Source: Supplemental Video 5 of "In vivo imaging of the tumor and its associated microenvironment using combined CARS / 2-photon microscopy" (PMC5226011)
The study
The authors built a microscope combining CARS (label-free contrast from chemical bonds), 2-photon fluorescence and second harmonic generation (SHG), and test it for imaging tumors and their surroundings in mice, both in excised tissue and in live animals.

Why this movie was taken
It belongs to a set (Movies 4-6) of time-lapses of blood vessels in squamous cell carcinoma (SCC) tumors, filmed in live mice through dorsal skinfold optical windows. Green is GFP in the SCC cancer cells. Red is CARS at 2,930 cm−1 (CH3 stretch, protein-rich; lipid also gives signal), which shows unlabeled cells, including red blood cells. The paper assigns SHG (collagen) to cyan; it is unclear whether that channel is shown here. Single panel. The printed clock runs from 0 to about 4 min 7 s over 150 frames, about 1.7 s per frame. Scale bar 30 µm. The paper describes multi-colored lines as computed red blood cell tracks; if such lines appear, they are overlays, and the 'Time' color bar probably refers to them. Breathing or other mouse movement can cause flickering across parts of the image.

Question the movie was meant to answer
Can unlabeled red blood cells be followed in tumor vessels in a live animal, and how do they move?

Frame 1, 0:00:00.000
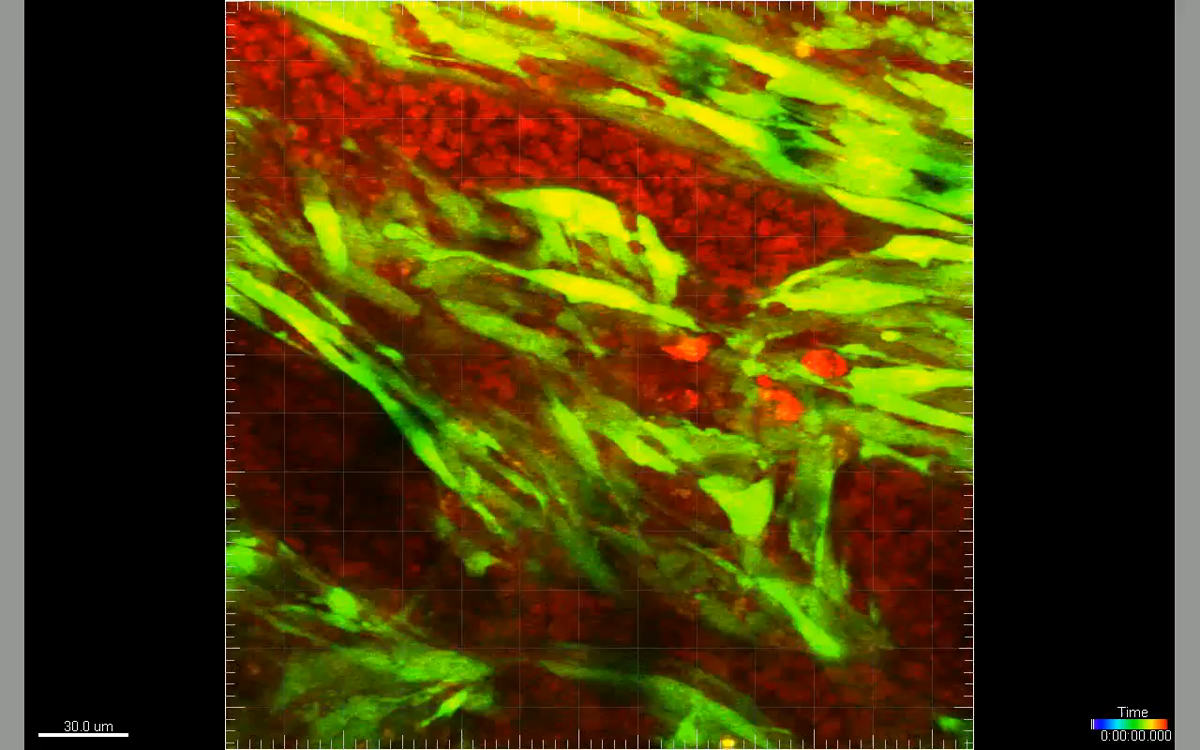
Squamous carcinoma cells here crowd around the blood vessels that supply them, in a live mouse. The GFP-bearing cancer cells are long and spindle-shaped, lying mostly parallel to the large vessel, and many press close to its edge. The vessel is about 25–35 µm wide for most of its length and about 40 µm before its tapered end, far broader than a capillary, and its red cells carry no label: their dense protein, mainly hemoglobin, and membrane lipid probably give the CH3 CARS signal. Endothelium is not marked, so the wall is inferred from where the packed cells stop.

In healthy tissue, pressure differences drive red cells quickly through an ordered network. Tumor vessels are often dilated, leaky and irregularly branched, so flow can be slow, reversing or stalled, which limits oxygen delivery. The movie tests whether individual red cells can be followed to reveal this.

At the start, red cells about 5–6 µm across fill the vessel almost shoulder to shoulder, narrowing toward a possible junction among the tumor cells. Their outlines are sharp, whereas fast flow would smear them during the scan, so blood here is probably slow or stalled; one frame cannot decide. Fainter grainy areas below may be other blood-filled vessels. Several brighter cells, the largest about 15 µm, sit between the vessels, too large for red cells; they may be leukocytes or other stromal cells.

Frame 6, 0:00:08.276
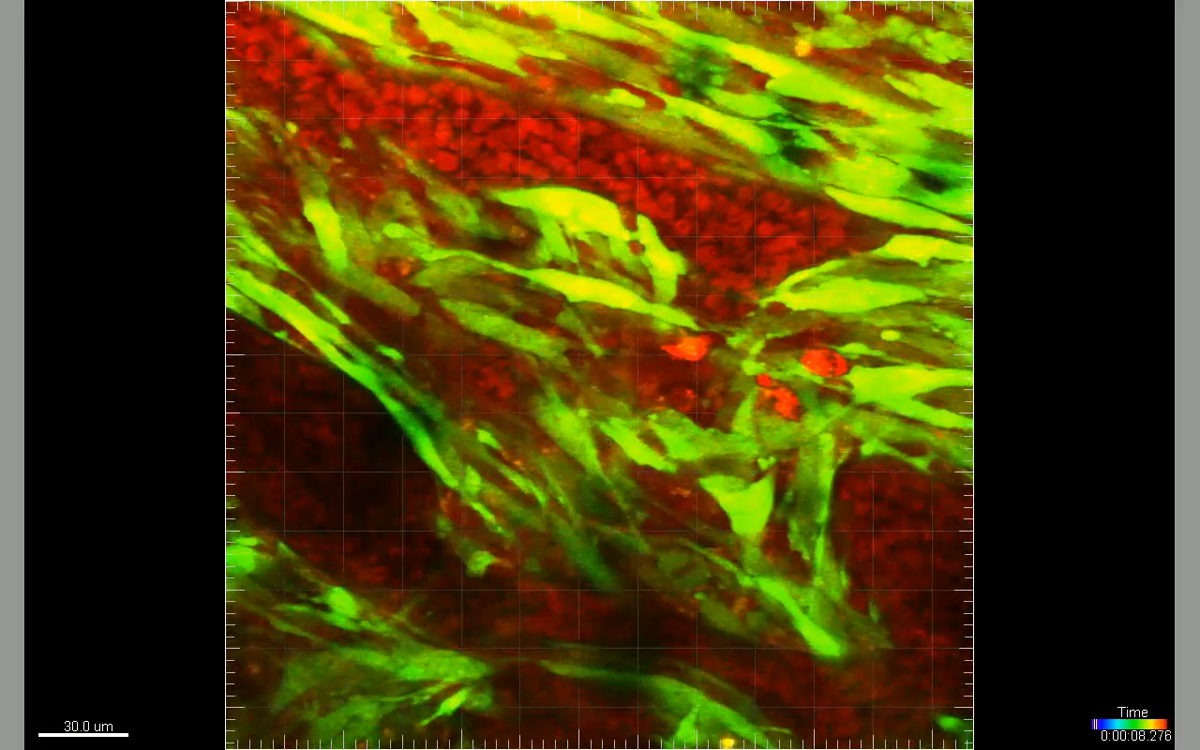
Blood is moving in all the visible vessels, but slowly, and in one general direction. In the middle of the large vessel, red cells creep toward the tapered end at about 0.1–0.25 µm/s; near the taper they advance 0.1 µm/s or less, and at the far broad end they hardly move. Each step is much less than a cell diameter, so the crisp packed cells can be matched from one view to the next while the cancer cells beside them stay fixed.

The dimmer grainy areas also carry moving red cells, which makes them blood-filled vessels. Cells beyond the rod-like cancer cell run in the same sense at roughly 2–2.5 µm/s, and those below the long cancer-cell strand at about 0.4–0.7 µm/s. Even the fastest is far slower than normal flow in venules this wide, so oxygen supply is probably poor.

One red-cell-sized body keeps its place in a notch between cancer cells, probably trapped or outside the stream. The large bright cells also hold position, which fits resident stromal cells or arrested leukocytes.

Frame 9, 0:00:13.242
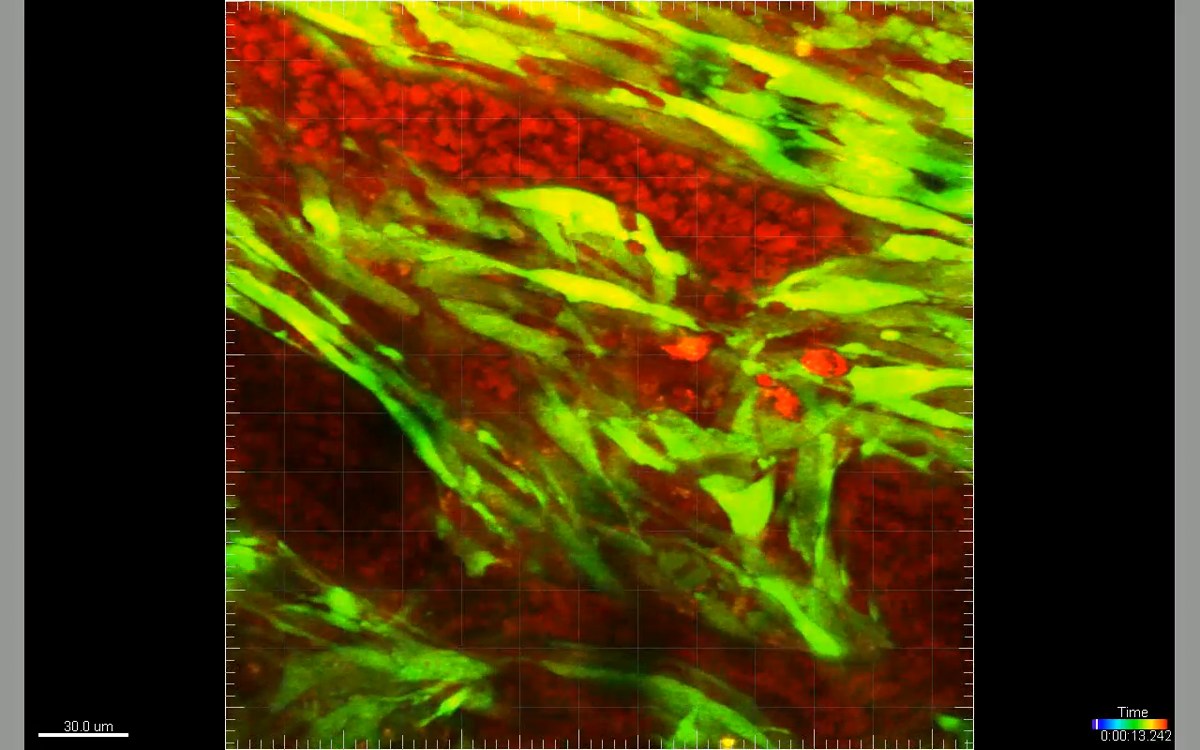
Red cells in the large vessel keep creeping toward its tapered end, at about 0.05–0.1 µm/s in the middle section. That is at most a few tenths of a micrometer per 1.7 s step, so most cells keep the same neighbors and can be recognized from view to view. Flow is much quicker in the dimmer vessels: about 2.5 µm/s beyond the rod-like cancer cell, and roughly 0.3–1.2 µm/s below the long cancer-cell strand, all in the same sense. The contrast shows how unevenly tumor blood is shared between neighboring channels, although the imaging plane may also graze the wall of the large vessel, where cells move slowest.

At 13 s the arched cancer cell and the nearby blood change outline together, then recover by the next view. This fits a brief jerk of the tissue, probably a breath, rather than flow or crawling.

The body in the notch and another beside the cancer cell at the tapered end stay put, as do the large bright cells, so they are probably outside the moving column.

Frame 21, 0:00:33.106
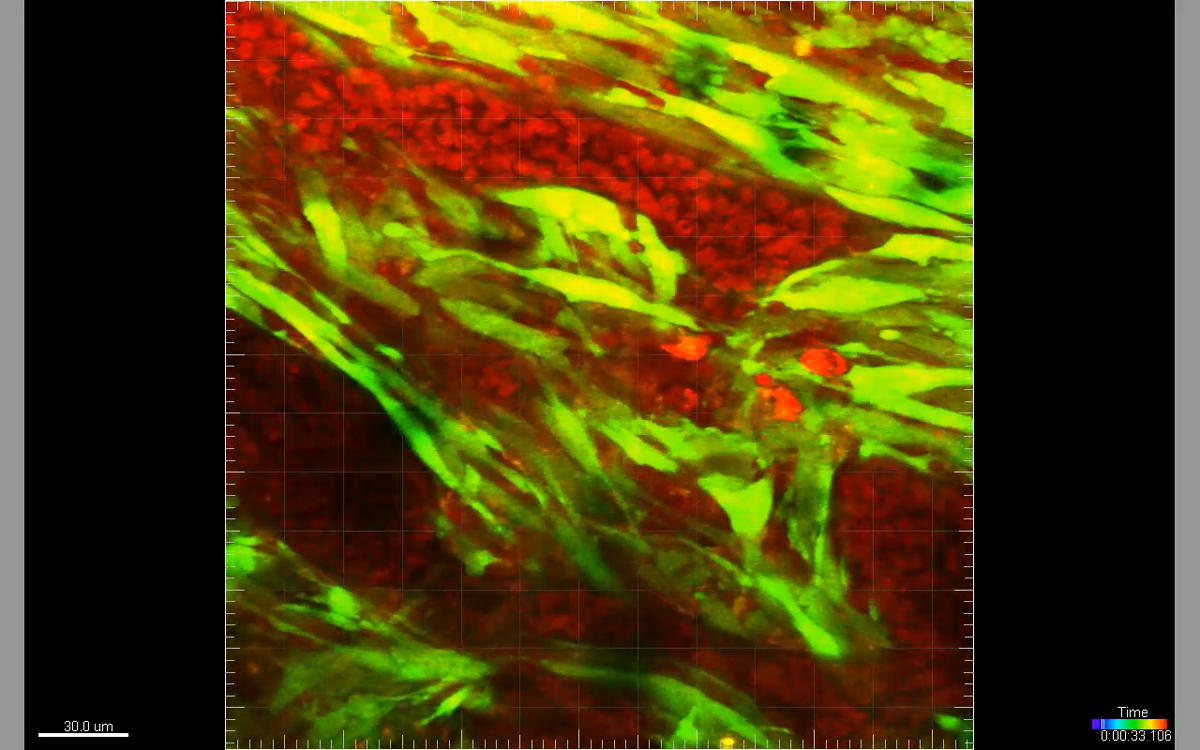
Blood is slowing in the vessels through these 20 seconds. In the middle of the large vessel, red cells still edge toward the tapered end, but only at about 0.02–0.06 µm/s, close to standstill. Beyond the rod-like cancer cell, flow falls from about 2.5 to below 2 µm/s, still in the same sense, while cells below the long cancer-cell strand move at roughly 0.4–0.6 µm/s. Since separate channels slow together, the pressure difference driving them is probably falling, although nothing here measures pressure.

Individual red cells are easy to recognize at this pace. One with a dim center, as expected of a biconcave disc seen face-on, stays beside the arm of the arched cancer cell among nearly the same neighbors.

Cancer cells in one strip of tissue at a time gain and lose outline together for a single view, then revert. These jerks recur about every 2.6 s, last about 0.2 s, and are probably breaths.

The body in the notch, the one at the tapered end and the large bright cells do not move.

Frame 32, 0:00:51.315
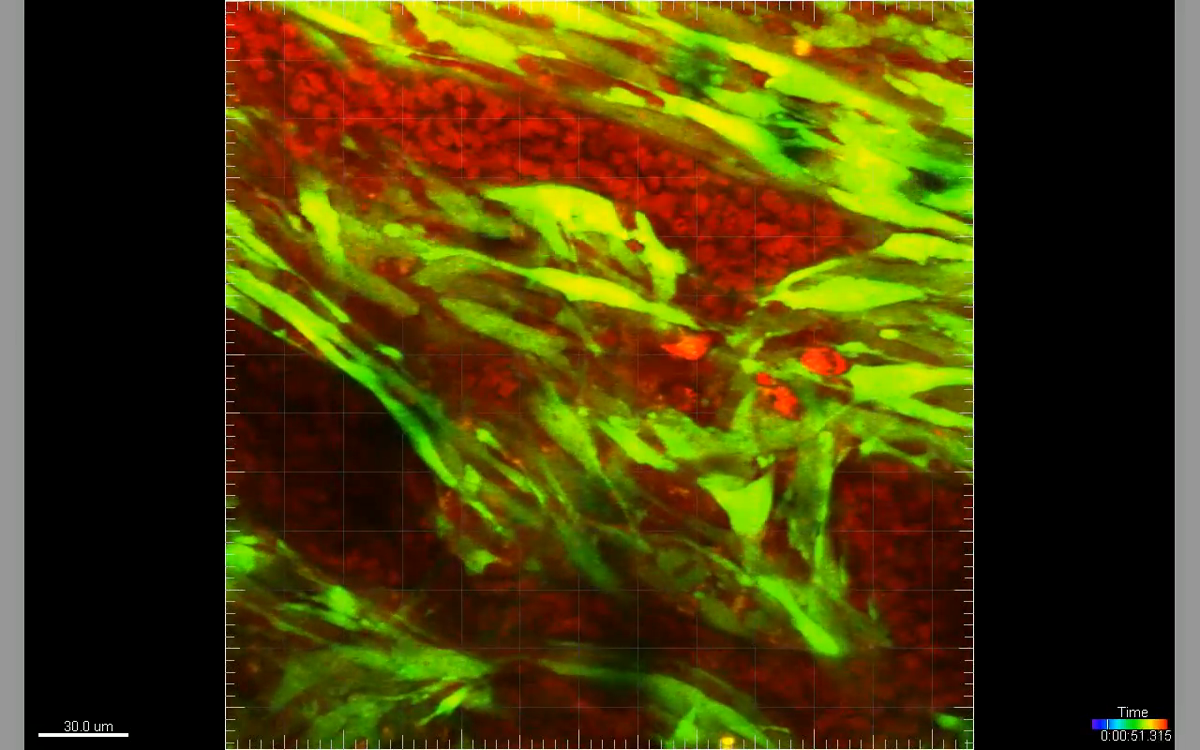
Red cells in the large vessel come to a halt and begin to creep back. Between about 35 and 45 s the middle section changes sense, and by 51 s its cells move at a few hundredths of a µm/s away from the taper, toward the broad end, where cells already drift that way at about 0.2 µm/s. The packing hardly changes, because whole groups shift together.

In the dimmer vessels the earlier motion fades without yet turning. Beyond the rod-like cancer cell it drops from about 1.4 to 0.2 µm/s, and below the long strand to about 0.2–0.3 µm/s. This shared loss of speed points to a falling pressure difference across the local network, perhaps from a change in a feeding or draining vessel outside the field; the movie cannot show which.

At 51 s the arched cancer cell and its neighbors change outline together for one view, as in earlier brief jerks, so breathing is likelier than crawling.

The body in the notch and the large bright cells keep their places, as expected for cells outside the stream.

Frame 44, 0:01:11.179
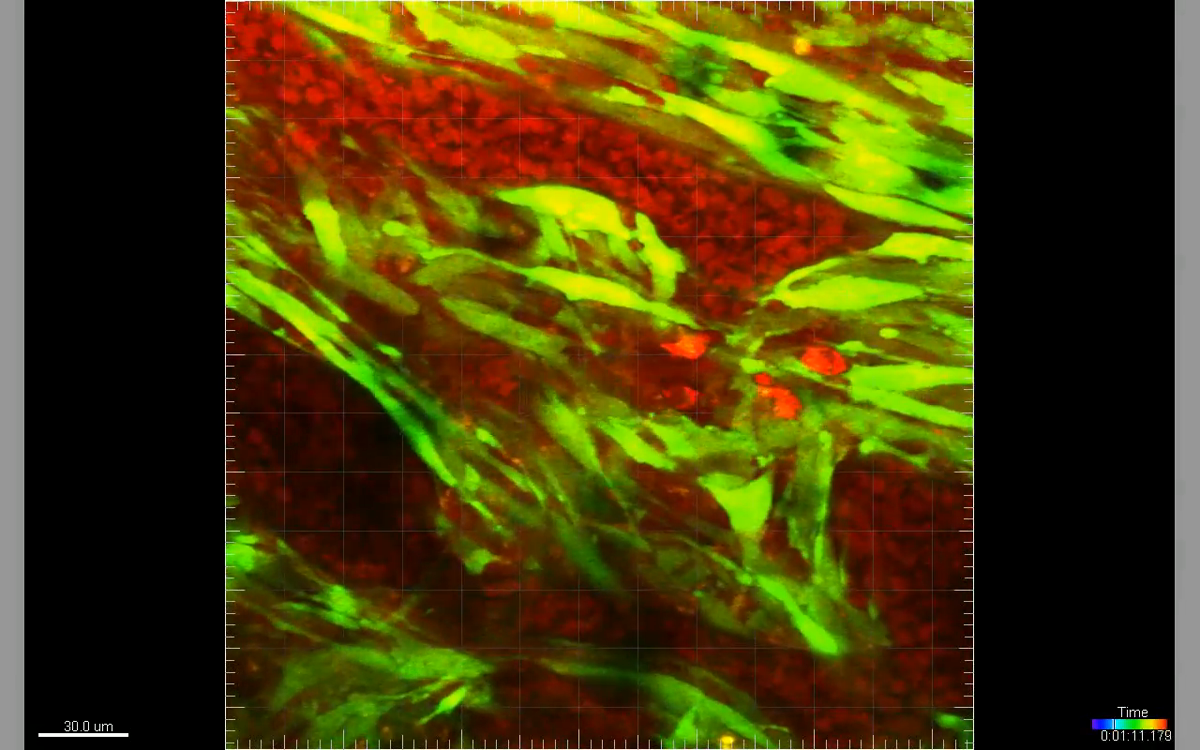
Blood nearly stands still across the field, at the turning point between two flow directions. In the dimmer vessels the original motion has fallen to about 0.1–0.2 µm/s or less, including the channel beyond the rod-like cancer cell, which ran above 2 µm/s at the start. In the large vessel, red cells already creep the other way, away from the taper, at only about 0.02–0.07 µm/s in the middle and about 0.2 µm/s at the broad end.

At this speed almost every red cell keeps its place among its neighbors, and the dim areas show clearer red-cell-sized grain because their cells blur and shift less between views. A halt of this kind would briefly stop fresh oxygen arriving by flow, leaving nearby cancer cells to draw on what the standing cells still hold, though oxygen is not measured.

The cancer-cell outlines that jumped at 51 s return at once, so breathing explains them better than crawling. The large bright cells keep their places.

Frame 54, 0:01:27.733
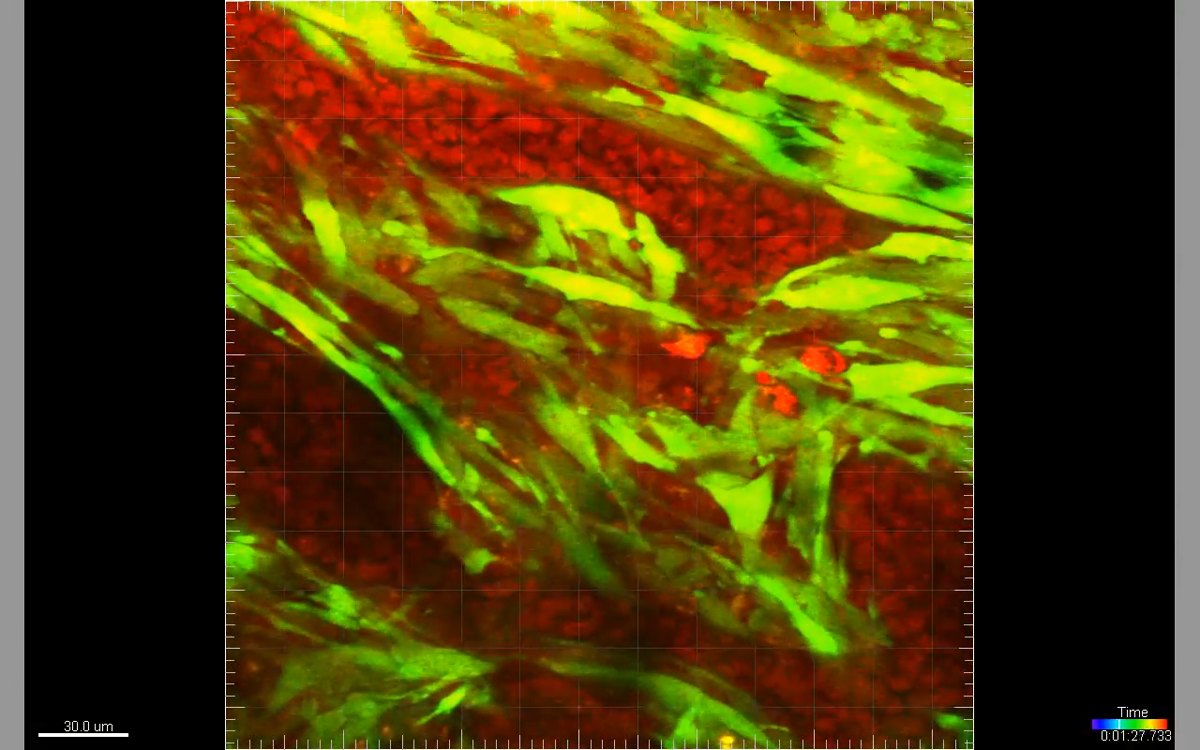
The near-standstill continues, but the new direction starts to show. In the large vessel red cells creep away from the taper at about 0.05–0.1 µm/s, and at about 0.15–0.3 µm/s toward the broad end. Beyond the rod-like cancer cell the motion has now turned as well, at about 0.2 µm/s or less on average. Below the long cancer-cell strand the cells waver around zero, with small steps either way. The channels therefore do not turn at exactly the same moment, which would fit a network whose branches feel the changing pressures differently.

Near the taper some red cells look elongated. Motion here is far too slow to smear them during the scan, so discs turned edge-on or deformed by crowding are likelier.

The large bright cells keep their positions, but their internal pattern varies. The roundest shows dark patches within strong CARS signal. A nucleus or vacuoles in protein- or lipid-rich cytoplasm could produce this, as in a macrophage or granulocyte, but a small focus change could expose different slices. None visibly migrates.

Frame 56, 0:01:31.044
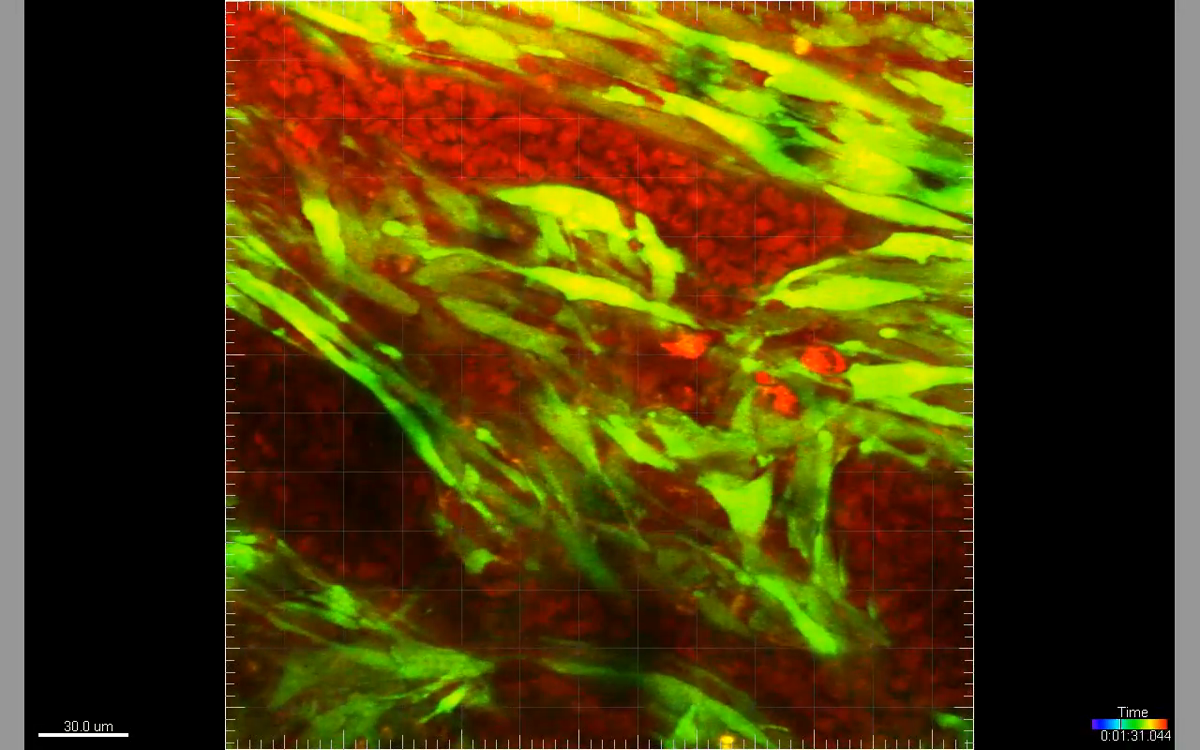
Blood remains close to standstill: red cells in the large vessel creep away from the taper by less than 0.1 µm/s in the middle, and those in the dimmer vessels move hardly more. Over these 3 seconds most cells keep both place and neighbors.

A compact bright body, about 5 µm across, lies among the cancer cells on the far side of the large vessel. It is faint at 1:28, when breathing shifts that strip of tissue, and is back at full brightness 1.7 s later. Because the same body sits there in earlier views, it has not just arrived; the tissue moved out of the imaging plane and returned. It gives strong signal in both the CARS and GFP channels, unlike the red cells, so it may be a cancer-cell fragment or an autofluorescent stromal cell, and nothing here settles which.

The roundest large bright cell keeps its place while its dark internal patches change, consistent with either a moving interior or slight refocusing.

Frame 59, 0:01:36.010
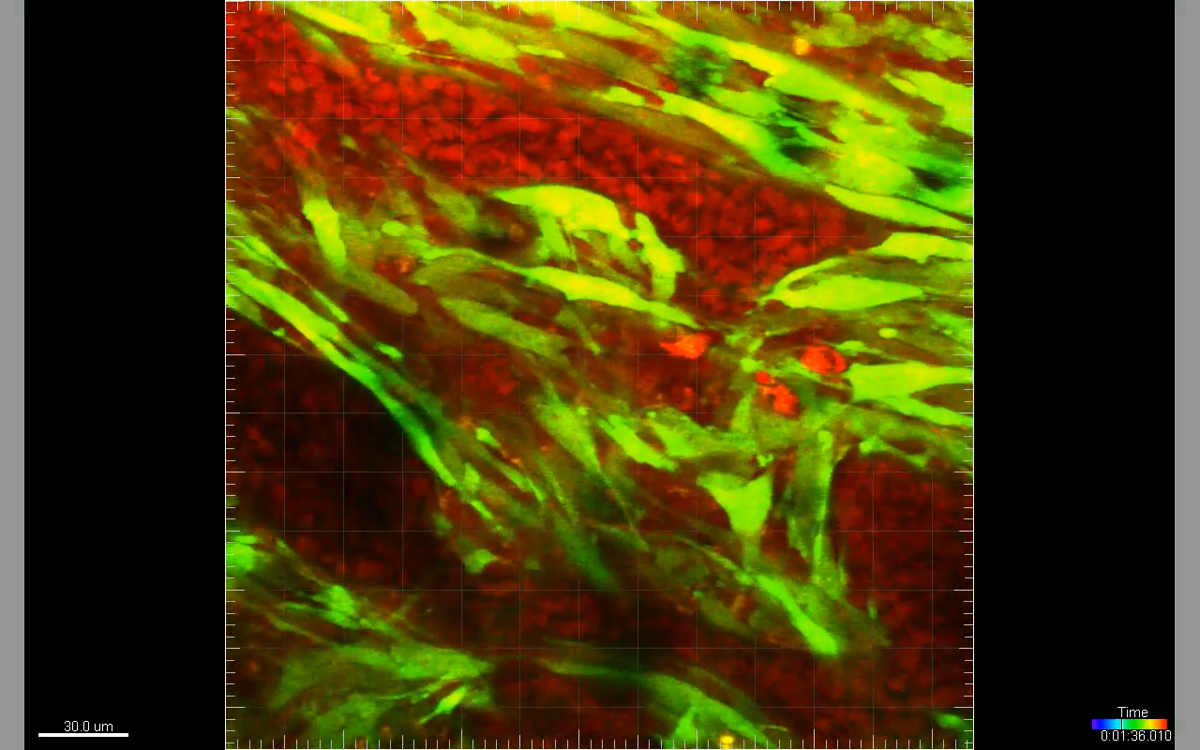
Flow has now turned in every visible vessel. Red cells below the long cancer-cell strand, the last to turn, move back at about 0.15–0.2 µm/s, and those beyond the rod-like cancer cell at about 0.7 µm/s. In the large vessel they creep from the taper toward the broad end at about 0.1–0.15 µm/s in the middle and 0.25–0.35 µm/s at the broad end. All of this is opposite to the sense at the start. The cancer cells stay fixed, so the blood and not the tissue has changed direction. The pressure difference across this part of the network has presumably changed sign.

The compact bright body among the cancer cells beyond the vessel is still in place.

At 1:32.7 a depth shift makes a GFP cancer cell seem to extend into a dark pocket beneath the arched cell, then revert within 1.7 s, far too fast for crawling. The pocket, weak in both GFP and CARS, holds a small, dim body. It may be a fluid-filled tissue space or a small plasma-filled vessel, but nothing visibly flows through it.

